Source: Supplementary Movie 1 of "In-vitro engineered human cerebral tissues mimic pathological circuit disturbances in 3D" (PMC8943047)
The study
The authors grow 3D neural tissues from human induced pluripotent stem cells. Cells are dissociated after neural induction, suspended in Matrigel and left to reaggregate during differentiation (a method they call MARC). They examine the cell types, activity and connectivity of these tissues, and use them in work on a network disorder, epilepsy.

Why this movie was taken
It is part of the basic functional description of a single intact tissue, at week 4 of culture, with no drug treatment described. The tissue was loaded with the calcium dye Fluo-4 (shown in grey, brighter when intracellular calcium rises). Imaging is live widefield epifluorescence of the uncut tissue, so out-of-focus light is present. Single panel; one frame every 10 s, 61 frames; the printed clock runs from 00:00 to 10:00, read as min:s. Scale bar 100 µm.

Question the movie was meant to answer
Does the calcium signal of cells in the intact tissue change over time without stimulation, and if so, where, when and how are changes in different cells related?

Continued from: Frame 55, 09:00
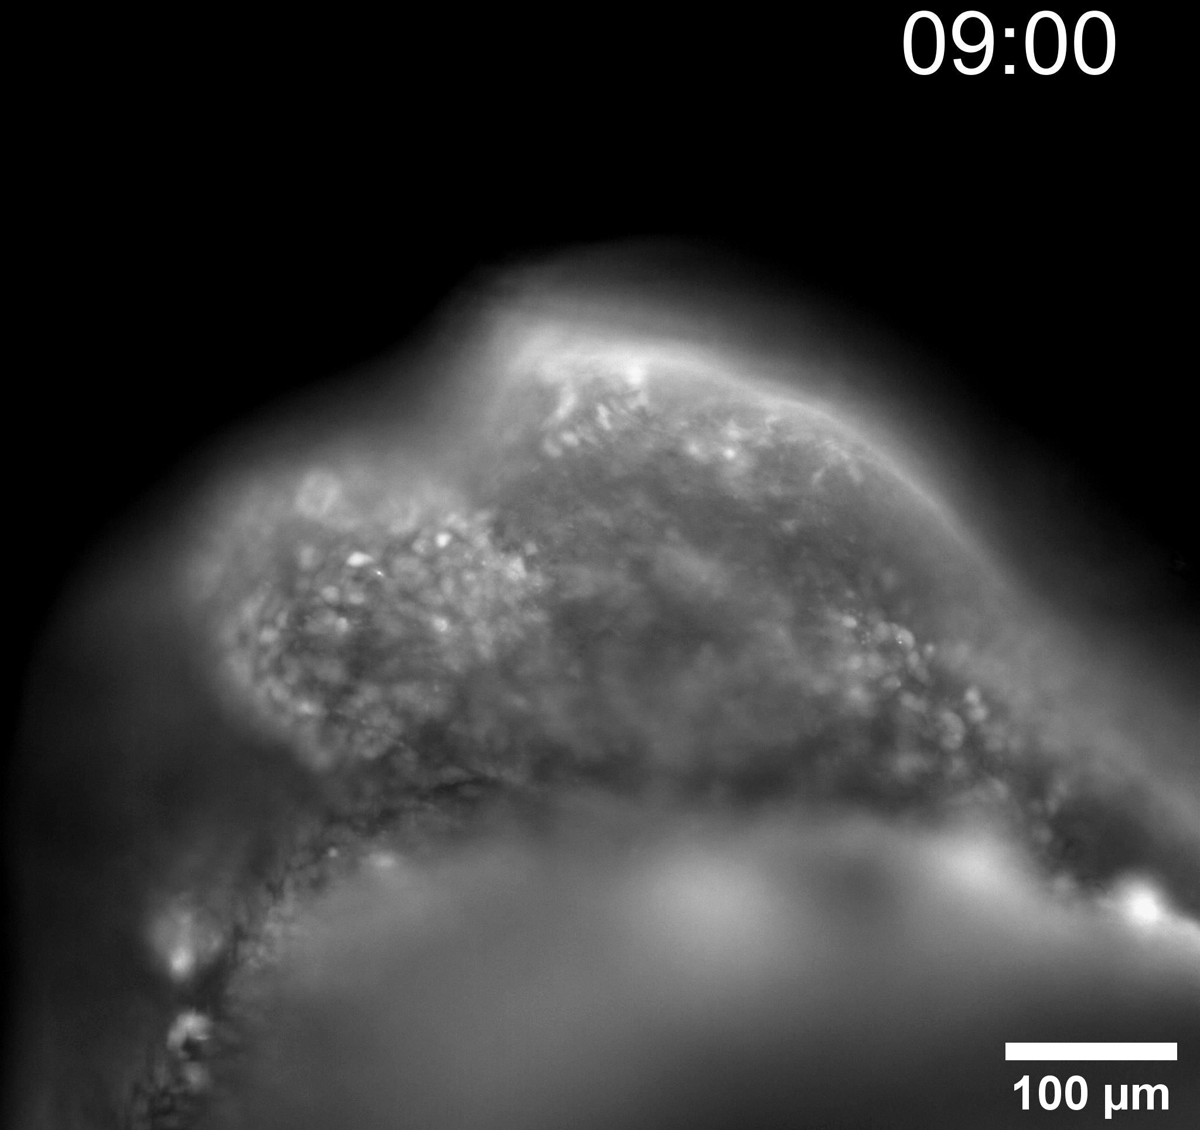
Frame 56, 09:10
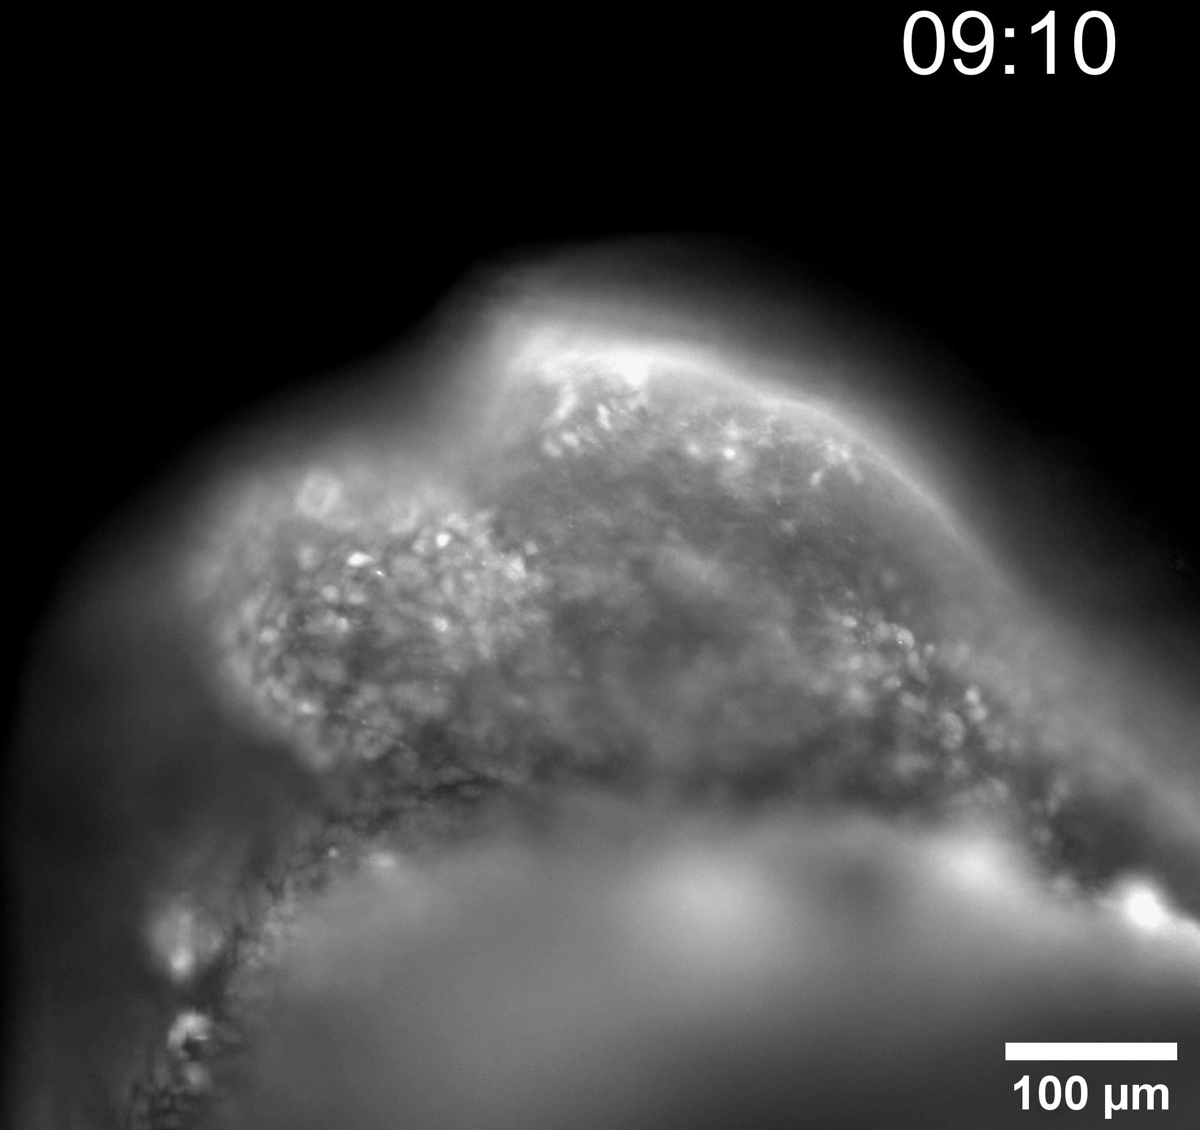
The tissue looks brighter everywhere at 09:10, but this is unlikely to be calcium. The apex, the bulge's interior, the side lobe and the underlying mass all step up together within 10 s, by the same amount wherever they start equally bright; the apex stands out only because it is the brightest part. A coordinated rise would be expected to favour some cells and depths over others. Illumination, stray light or display scaling therefore explains it better, as for the smaller step at 00:50, although a truly uniform rise in calcium cannot be excluded with a single-wavelength dye.

Beneath this step, one real local event can be followed: the brief-firing soma near the bulge's outer margin rises again relative to its neighbours, its first clear event since 07:20. The linked pair on either side of it has not yet responded. The side lobe's focused somata keep much the same relative brightness, so they give no sign of joining in. Activity is still local, and no spread between cells is resolved.

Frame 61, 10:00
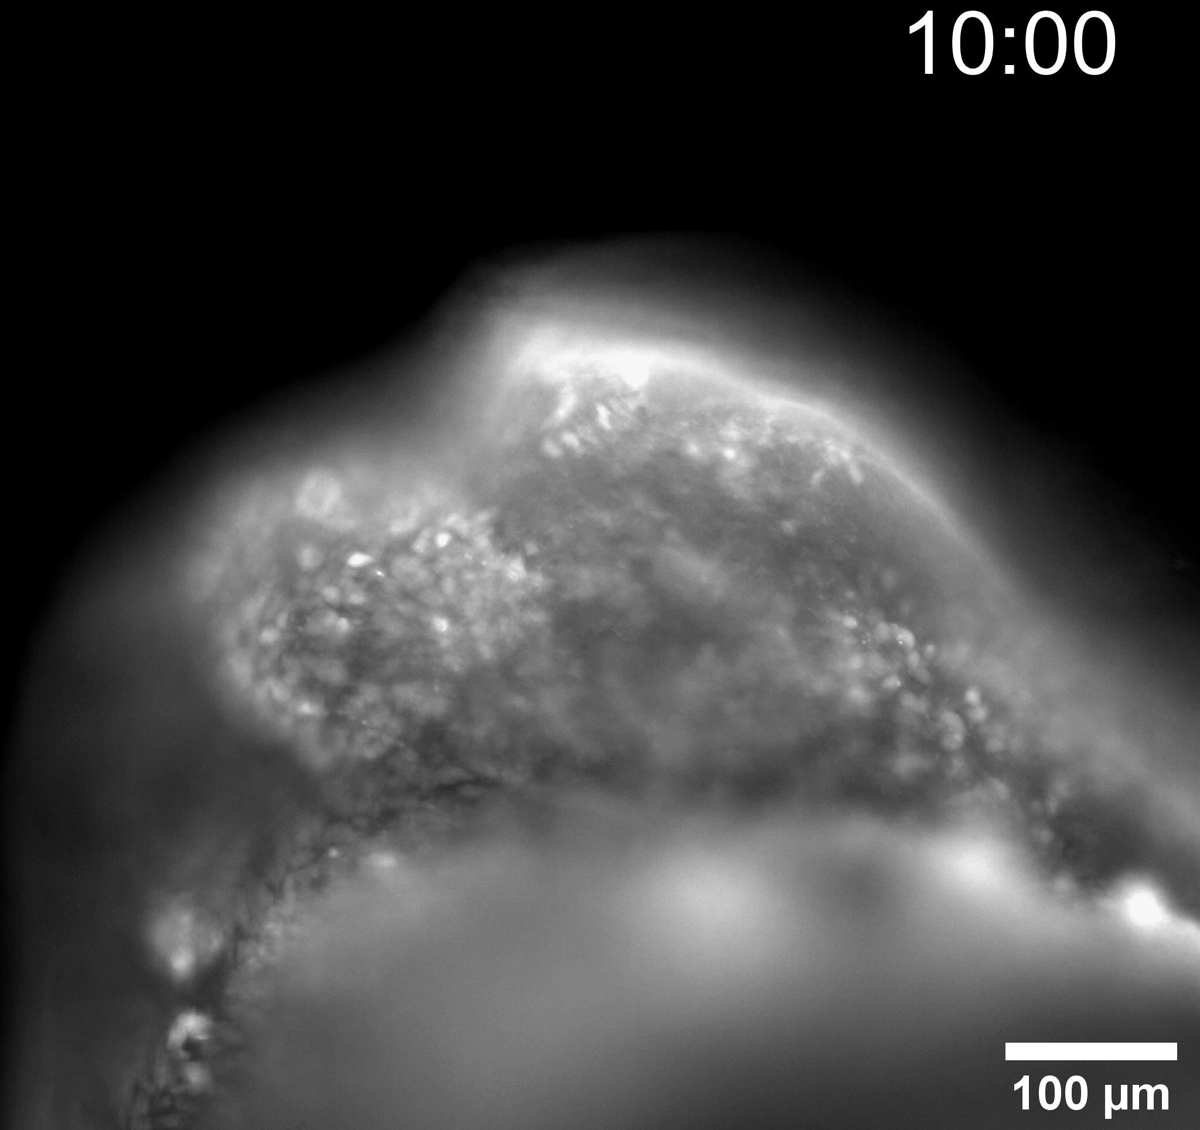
The linked pair near the bulge's outer margin ends its long silence. The elongated cell and its partner rise together at 09:20, dip at 09:30, rise together again at 09:40 and are clearing by 10:00, with the thin line between them brightening too. Since their first decline at 00:00 they have thus acted in step every time, after gaps of 100 s, more than six minutes and then 20 s, while no third cell reliably follows. One cell with a long process, or two cells coupled directly through a gap junction or synapse, would fit; Fluo-4 cannot choose between them. The soma between them rose at 09:10 and again at 09:50. It preceded the pair by one sample at 09:10 and at 02:50, but most of its events have had no follower, so driving is only a possibility.

The general brightness gained at 09:10 persists without a calcium-like fall, as expected of an illumination or display change. A packed side-lobe soma steps up again at 09:40, and a small one on that lobe's outer flank at 09:30.

Over ten minutes, unstimulated cells thus raise and clear calcium at scattered sites, some repeatedly and irregularly, with one pair in lockstep and no wave. Sampling every 10 s cannot exclude fast network firing or identify the cell types.

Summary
This aggregate of human iPSC-derived neural cells generates calcium signals without stimulation. Its cells keep resting calcium low with pumps and ER uptake; channel opening or IP3-driven store release raises it, and clearance restores it. Fluo-4 reports that cycle but not its source.

A few cells account for the clearest events, each on its own schedule. A cell at the far edge of the underlying mass surged at 00:30, 02:20, 05:40 and 08:00, by about 40–60%, clearing within tens of seconds. A soma beneath the apex, with its probable process, rose at 00:40 and 08:40. Near the bulge's outer margin, an elongated cell and a partner about 45 µm away rose together at 01:20, 03:00, 09:20 and 09:40, joined by a thin line that lit up with them. A soma lying between them fired briefly about ten times without reliably engaging them. A cell at the opposite end of the mass rose once, at 08:20. Whole-tissue brightness steps at 00:10, 00:50 and 09:10, and the dimming around 03:30, affected all regions alike and probably reflect illumination or display.

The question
Yes: calcium changes spontaneously, at scattered sites: the far edge of the mass, the outer margin, the apex and, with smaller or slower changes, the side lobe. Sharp rises are complete within one 10 s step, fall over roughly 10–40 s and recur irregularly. Most packed cells show no such transient.

Changes in different cells are mostly unrelated, with one exception: the marginal pair moves in lockstep in every event, including the decline at the start. The line between them means this could be one cell with a long process rather than two coupled cells. No wave or tissue-wide synchrony was seen. Sampling every 10 s and out-of-focus light could hide fast synchrony, so apparent independence is not proof of it. In networks dissociated from human cerebral organoids, activity was almost all unsynchronised at 16 days and partly synchronised by 30 (PMC6739638), so a mostly asynchronous young tissue is plausible. Cell types cannot be assigned.

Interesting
1. The marginal pair fires jointly, then is silent for over six minutes, then fires twice in 20 s. I am confident of the lockstep, unsure whether it is one cell or two. The intervening soma preceded it by 10 s at 02:50 and 09:10, but most of its events had no follower. Filling single cells with dye, then fast imaging with gap-junction and synaptic blockers, would decide.

2. The far-edge cell repeats similar surges at 110, 200 and 140 s. It could be a progenitor or glial cell releasing stores, or a neuron bursting. I am fairly sure of recurrence, unsure of mechanism. The dye itself may contribute: in rat suprachiasmatic neurons, Fluo-4 loading was found to induce calcium spikes lasting 10–100 s (PMC2835761). A protein sensor, tetrodotoxin and thapsigargin would test this.

3. Some side-lobe somata change slowly or in small steps: one steps up by about 9% at 05:40, 06:50, 07:40, 08:50 and 09:40, while others drift over minutes. Repeated small store release is possible for the first; slight tissue displacement, about 2 µm or less over the movie, is plausible for the drifts. Confidence is moderate for the steps and low for the drifts; a ratiometric sensor with z-stacks would help.

